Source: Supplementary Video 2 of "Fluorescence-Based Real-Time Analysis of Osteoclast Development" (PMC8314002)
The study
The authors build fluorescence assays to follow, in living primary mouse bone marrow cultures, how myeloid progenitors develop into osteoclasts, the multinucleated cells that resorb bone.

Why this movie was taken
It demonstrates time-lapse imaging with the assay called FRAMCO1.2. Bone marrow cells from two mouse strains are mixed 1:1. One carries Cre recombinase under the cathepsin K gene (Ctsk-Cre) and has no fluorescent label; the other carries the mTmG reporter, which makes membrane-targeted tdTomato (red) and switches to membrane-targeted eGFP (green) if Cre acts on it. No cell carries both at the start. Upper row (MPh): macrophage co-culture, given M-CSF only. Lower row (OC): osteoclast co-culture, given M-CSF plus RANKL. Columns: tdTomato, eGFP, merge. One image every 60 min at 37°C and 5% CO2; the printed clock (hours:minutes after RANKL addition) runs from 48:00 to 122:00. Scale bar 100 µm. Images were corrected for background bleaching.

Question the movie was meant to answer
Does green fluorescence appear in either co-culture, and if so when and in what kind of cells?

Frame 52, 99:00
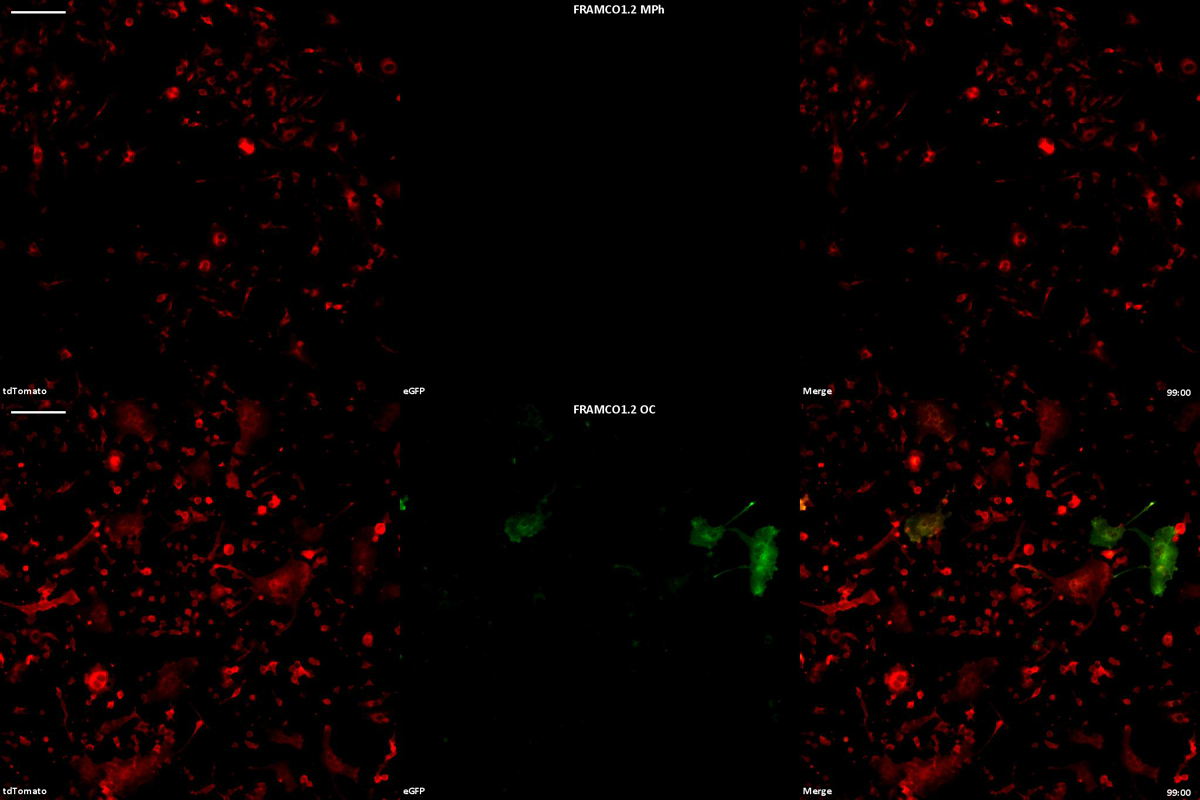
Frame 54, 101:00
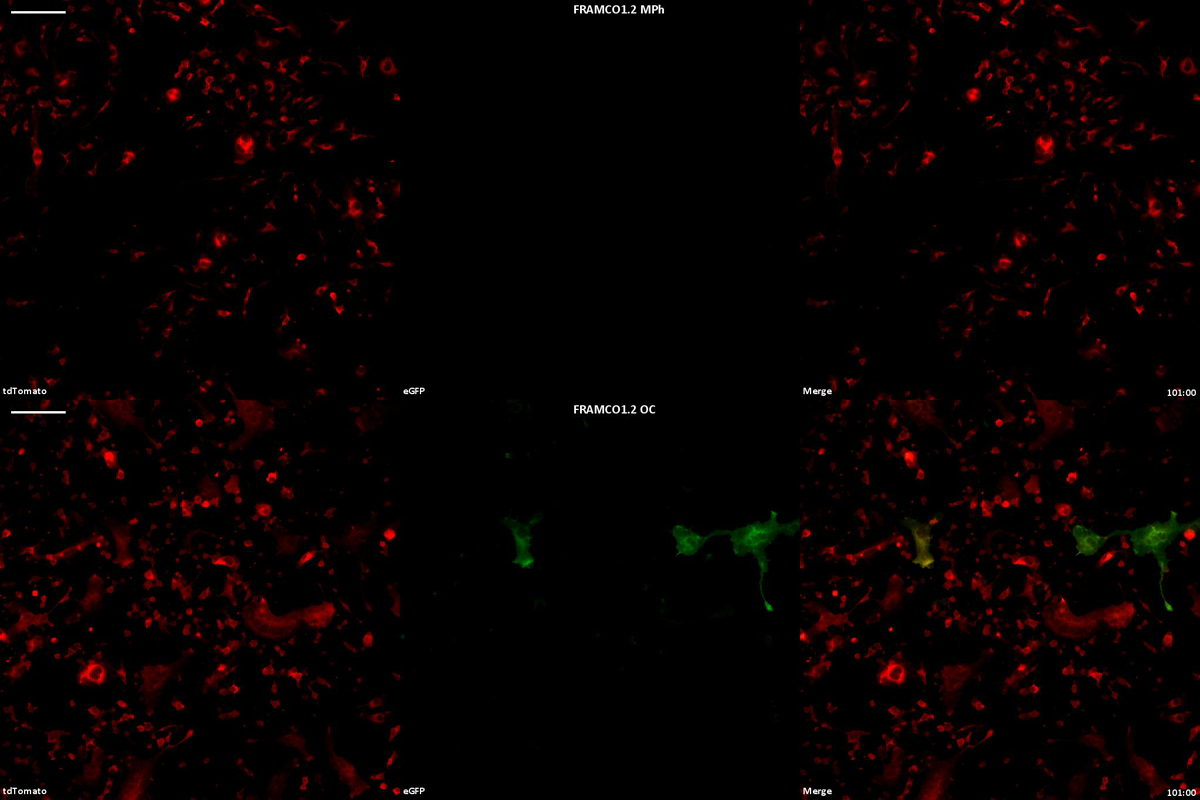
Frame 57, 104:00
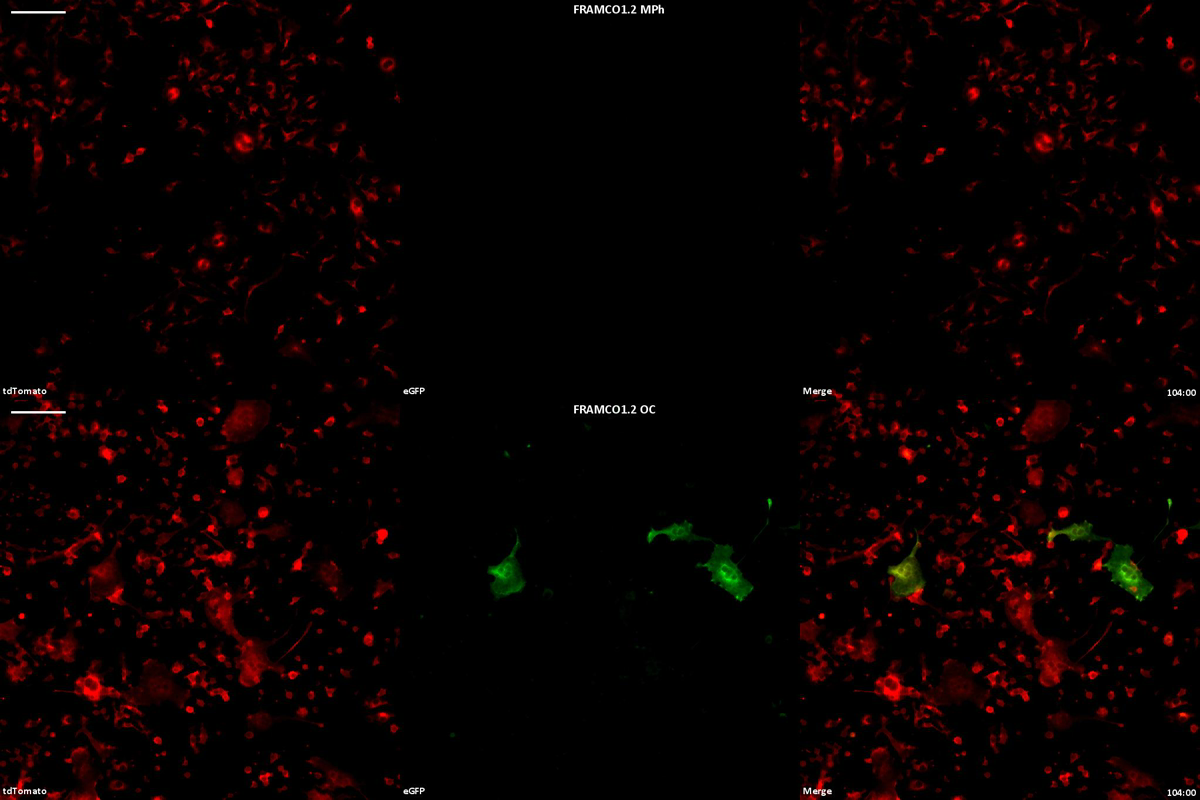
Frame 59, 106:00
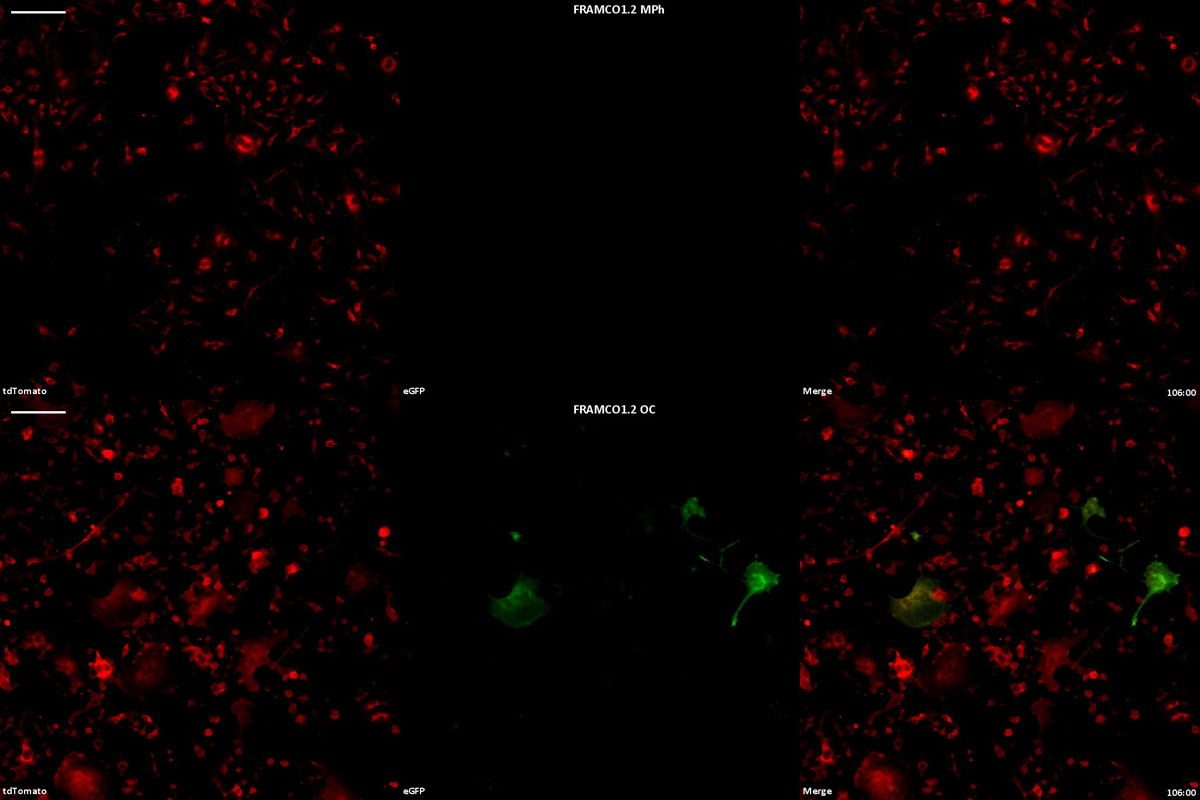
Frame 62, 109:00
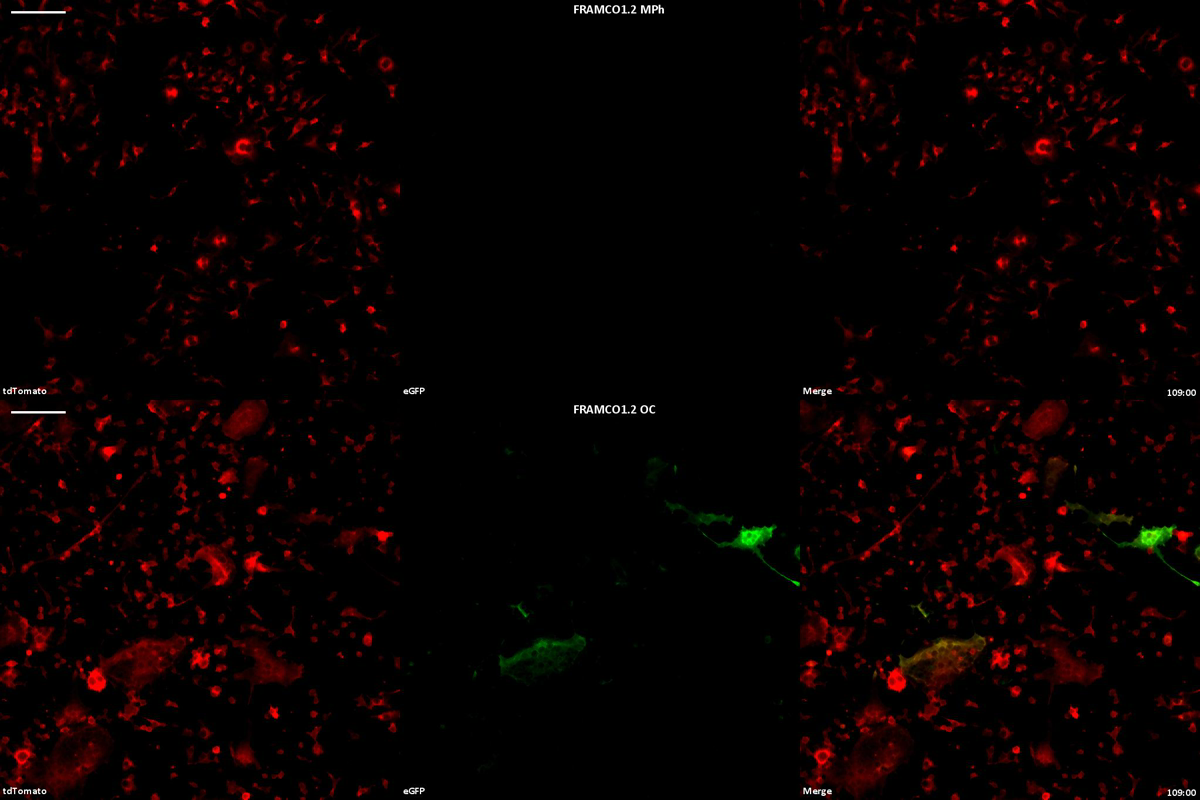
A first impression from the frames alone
Hybrid osteoclast fission may share the two membrane labels unequally, as if a recently absorbed partner were partly handed back. The second hybrid takes in a small tdTomato cell at 96-97 h and pinches from 98 h at the arm where that partner joined. By 104-109 h the smaller product shows clearly more tdTomato relative to eGFP than its sibling, and the cell followed as this product is tdTomato-rich by 115 h. A body descended from the larger product is nearly tdTomato-free at 119 h. If cytoplasm and membrane had fully mixed, each product should begin with the same ratio. From established knowledge, both mTmG reporters carry the same type of membrane anchor, so the anchor should not sort them. My inference is that fission can follow the boundary of an incompletely mixed fusion, giving daughters different shares of parental membrane and perhaps nuclei. Later divergence in synthesis, or tdTomato gained from neighbours, could also produce the difference.

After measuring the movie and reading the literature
A just-fused osteoclast pinches before its labels mix
In one cell followed hour by hour, a mouse bone-resorbing cell that had fused with a red neighbour pinched at the joining arm within about two hours, leaving a small body with a redder share of membrane label; the contrast largely faded while a bridge remained, and why it grew large later is untested.

The tests that would decide the mechanism cannot be run here: there are no nuclear labels, frames are hourly, and the movie holds one clean event. What follows describes that event, not osteoclast fission in general.

A red-only cell meets a green hybrid at 96 h, and by 97 h its arm contains both labels, redder outward. At 98 h that arm is a small body on a thin bridge, with a red-to-green ratio of 0.60 against 0.32 in the large body. The 1.7-fold contrast survives changes of offset, threshold and red cap and holds in 4 of 4 matched-green bins. Assuming the pre-fusion host ratio, about 30% of the imported red lay with about 14% of the green. So pinching before the labels mixed is well supported in this cell.

The contrast does not stay. The ratios are 0.38 and 0.32 an hour later and 0.39 and 0.35 at 100 h, with overlapping intervals. Summed green in the small body doubles between 98 and 99 h, so I infer continued mixing through the bridge; the break probably came near 105-107 h. Equalisation was not complete, however: the small body is still redder in matched-green bins at 100 h, while whole-body ratios including bright pixels point the other way, and panels fit best with a 2-pixel shift at 99-100 h.

The large difference seen at 104-115 h grows later. The ratio steps from 0.37 to 0.54 at 103 h, when red cells touch the small body, to 0.70 at 107 h, when a red arm appears where a small red cell had been, and to 1.70 by 114 h. A flat red neighbour turns faintly green meanwhile, above bleed-through. Contact therefore probably contributes, but a contrast of 1.2-1.5 was already present at 101-102 h. Continued tdTomato synthesis from a retained, unrecombined partner nucleus is a serious rival.

Video 3 gives one confounded candidate: a red-rich end persists for about 12 h after fusion before separation into 0.18 and 0.68, at the field edge beside other red cells. Video 1 cannot test it.

The paper's passages, Figures 6 and 7 and the supplement text do not mention it; Figures 8-11 were judged from captions. Jansen and colleagues described fusion, fission and re-fusion and suggested daughters of different nuclear composition; McDonald and colleagues showed two-colour recycling. What remains new is a single hourly record of label sharing soon after fusion, found in no paper in a limited search.

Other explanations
(a) Lasting unequal inheritance at the pinch explains the whole later difference: 0.15. For: small body redder in matched-green bins in all 7 frames tested (51-56 and 58). Against: contrast falls from 1.7 to 1.01-1.10 by frame 53, then grows far beyond its starting value. (b) The small body kept the partner's nucleus, unrecombined or poor in Cre, and went on making tdTomato while eGFP decayed: 0.3. Fits the slow rise and its start before visible contact; does not by itself explain the neighbour turning green or the red arm. Untestable here; may act together with contacts. (c) Overlap with red cells: matters in frames 52-54 and 56-57, not 51 (same with or without a red cap). (d) Clipping, thin-cell bias or misregistration: rejected for frame 51; possible in frames 52-53 (2 px shift), in the late near-zero red values and in Video 3. (e) Fission was not complete at 98 h: likely, since a bridge is visible in several of frames 52-57; the break is about frames 58-60.

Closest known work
Nearest, opened in passages: PMC3349023 (Jansen 2012). Same: mouse and rabbit osteoclasts fuse, split through thin tubes, may re-fuse, and the authors suggest daughters of different nuclear composition. Different: phase contrast without parental labels. PMC7938889 (McDonald 2021, opened in passages): red/green chimeras, fission and re-fusion; passages seen do not compare sister label ratios. PMC6033910 (opened in passages): same Ctsk-Cre plus mTmG co-culture, yellow and green hybrids; no fission found. PMC7589811 (opened in passages): cites fission and refusion. PMC13661916 (opened in passages): heterotypic fusion, no fission found. PMC3397214: search opening only. What is left as new: one hourly record of parental label ratios in two compartments straight after a fusion.

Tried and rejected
Threshold-only segmentation merged the sisters in frames 51 and 54; replaced by an opening-based split. Offsets, thresholds, red caps, matched-green bins and panel shift tested. Bleed-through as source of the neighbour's green rejected. Separation in frames 67-68 rejected as a control for fission without recent fusion, because its second body emerges at the field edge; so no control fission was obtained. Frames 73-75 show uneven labels in a dumbbell after contact with a red cell, but the movie ends before separation. Slopes of R on G were too scattered to settle frames 52-55.

